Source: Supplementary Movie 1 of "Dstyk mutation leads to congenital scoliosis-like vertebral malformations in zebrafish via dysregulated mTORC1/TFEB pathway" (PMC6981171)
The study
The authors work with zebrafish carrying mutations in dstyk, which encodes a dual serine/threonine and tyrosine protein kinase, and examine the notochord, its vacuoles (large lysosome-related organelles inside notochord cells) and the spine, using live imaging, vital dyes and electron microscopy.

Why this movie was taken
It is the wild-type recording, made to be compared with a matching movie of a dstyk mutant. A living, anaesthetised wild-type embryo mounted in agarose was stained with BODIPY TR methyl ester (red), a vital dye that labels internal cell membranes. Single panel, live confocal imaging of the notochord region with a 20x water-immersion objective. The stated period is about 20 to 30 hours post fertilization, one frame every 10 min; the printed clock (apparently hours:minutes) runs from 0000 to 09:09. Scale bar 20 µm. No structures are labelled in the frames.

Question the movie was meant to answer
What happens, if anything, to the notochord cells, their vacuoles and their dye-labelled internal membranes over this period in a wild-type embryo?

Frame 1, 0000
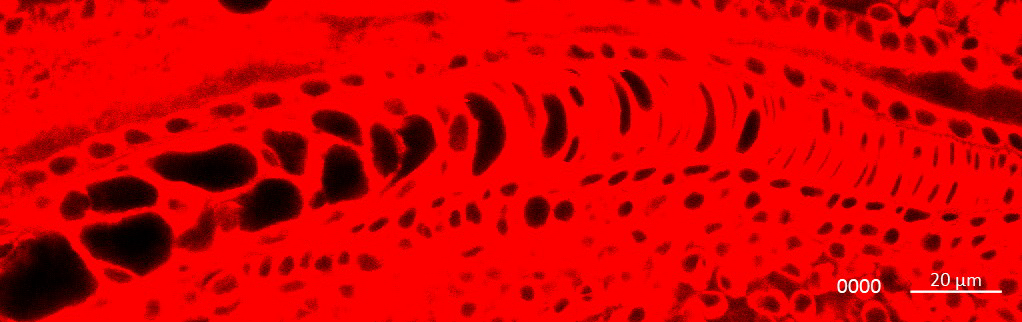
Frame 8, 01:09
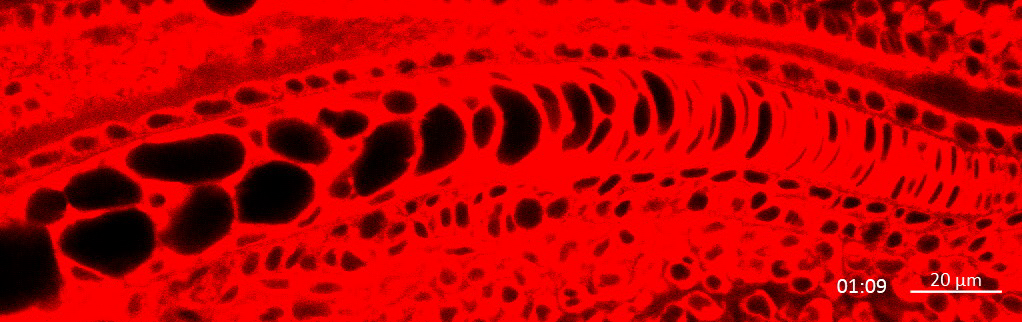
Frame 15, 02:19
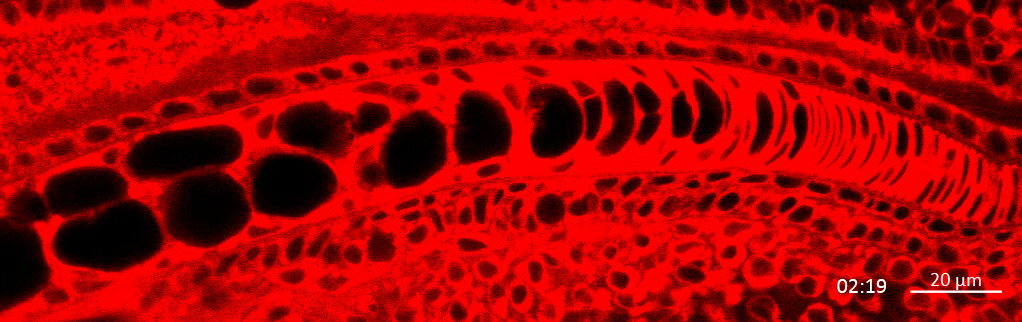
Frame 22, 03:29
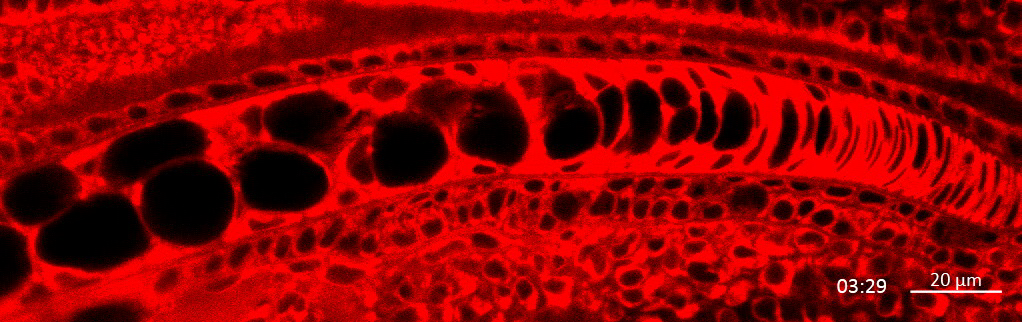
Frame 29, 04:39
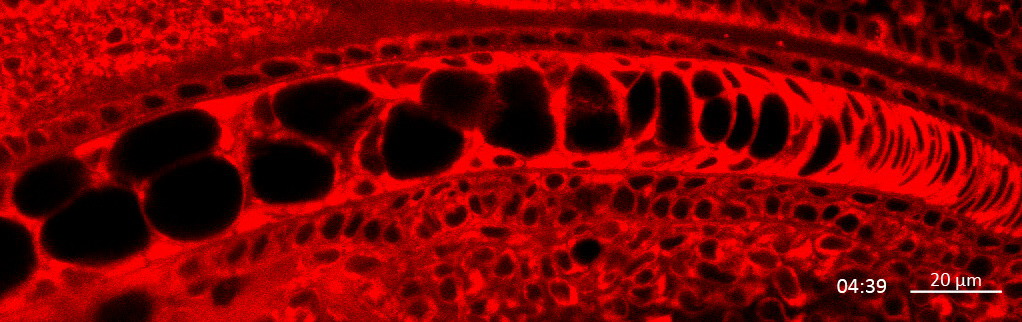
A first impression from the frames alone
Vacuole inflation starts in scattered cells along the disc stack, possibly at regular intervals, not as a smooth head-to-tail wave. Frames: at 0000 several well-opened crescents stand apart, with discs between them showing only thin slits or no lumen. The main gaps look roughly similar, about 15 to 18 µm by eye against the scale bar. From about 01:29 to 02:59 lumens open in the discs between, and several of these stay smaller. Established: sheath and vacuolated fates are separated by Notch signalling in zebrafish notochord. Inference: some cells may lead while neighbours are delayed by signalling, by pressure from the leader, or by cell age. Early starters may then end up largest and late ones be squeezed aside. Against this, one plane and a saturated start can hide small lumens, so the apparent gaps could be sampling.

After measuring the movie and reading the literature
Swelling notochord cells open unevenly along the row
In one optical slice of one young zebrafish's notochord, fluid-filled spaces open unevenly rather than strictly from head to tail, and most of the small spaces in between swell later, which the published cell-fate pattern explains only in part.

No test that could settle the cause can be run here: there is no z-stack, fate marker or cell-border label, and only one wild-type embryo in one plane.

The zebrafish notochord begins as a stack of coin-shaped cells. Some swell around one large vacuole; others become the thin outer sheath. The first reader saw swelling start in scattered cells, perhaps at regular intervals.

Uneven opening is seen. Among seven leading crescents, five of six gaps hold a thin or small profile, and all five lagged at least one lumen already open further tailward. Clipping exaggerates this: 51% of frame 1 is saturated, and matching a later frame to it hides about a third of dark objects. But crescents remain several times wider than nearby slits in the less-clipped frame 16. There is also an overall head-to-tail size trend, so the wave is real on average and rough locally.

Regular spacing is not established. Gaps average 15 µm, but significance depends on the null model, automatic picks vary between frames, and the alternation test had almost no power for so few lumens.

What became of the in-between profiles matters most. Four of five later opened; one stayed thin. With brightness matched, the c1/c2 pair grew 4.1-fold while B to E grew 1.6- to 2.5-fold. One of the four, a1, then faded from the plane. Early starters did not all end largest: G shrank in the plane, F slid ventrally, and a late lumen reached F's size. Crescent C split into two ovals for one frame, so movement through the plane could mimic some of these changes.

The mutant movie is also uneven without detectable regularity. The source paper describes gradual inflation along the axis; its 26-hour images show open cells among thin discs without comment, and its other vacuole images are later.

The nearest result is PMC9170247: Notch lateral inhibition keeps future vacuolated cells apart (0 of 51 adjacent). That probably accounts for discs that stay thin. It does not by itself account for four of five in-between lumens opening later, which may be off-centre cuts or a true lag. I favour the known pattern plus sampling; a true stagger remains possible but untested. Score: low.

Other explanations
(1) True staggering of onset among vacuolated cells by signalling, pressure or age (about 20%). For: 5 of 5 in-between profiles lagged an open tailward lumen; 4 of 5 then opened; c1/c2 grew 4.1x against 1.6-2.5x for B-E. Against: no z-stack; entry into the plane would look the same, and a1 and G later faded from it. (2) In-between profiles are simply sheath cells (about 10%). For: g1 stays thin. Against: 4 of 5 opened. (3) Saturation and plane sampling alone (about 10%). For: clipping hides slits. Against: several-fold contrast persists in frame 16, and growth survives gain matching. (4) Strictly smooth axial order: contradicted in this plane (0 of 5 in-between profiles fit it), but could hold in 3D.

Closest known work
Nearest: PMC9170247 (opened). Same: vacuolated-fate discs are isolated from each other by sheath-fate discs, shown by time-lapse in 4 fish. Differs: it reports fate; I found no onset times or final volumes among vacuolated cells in the passages read. Left as new: only the apparent lag of in-between lumens. PMC13615686 (passages opened): constant-speed vacuolation front and linear size gradient; same trend, not local order. PMC8327291 (passages opened): earlier anterior onset. PMC7012607 (passages opened): dstyk, vacuole fusion, packing; no onset order in the passages read.

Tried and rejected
Counting the fate of in-between profiles went against my first reading that they are mostly sheath cells; that reading is withdrawn. Lag-1 alternation: frame 1 all lumens -0.48 (P=0.01), head end only -0.59 (P=0.057); frames 9-22 at native gain P 0.33-0.96; over-gained head ends of frames 9, 16, 22 gave P 0.084, 0.007, 0.013. Clipping itself may create this, and the lists may include nuclei. Power was 4% at n=11 and 56% at n=24, so nulls are uninformative. First spacing null used the whole disc range and was replaced. F's 4.3x growth was dropped after gain matching. Merged automatic labels (A by frame 22, c1+c2 from frame 11, D from frame 21, several late h, D and E points) were not used. c1 and c2 merge on segmentation and may be one cell. In-between profiles and leaders were chosen by eye.

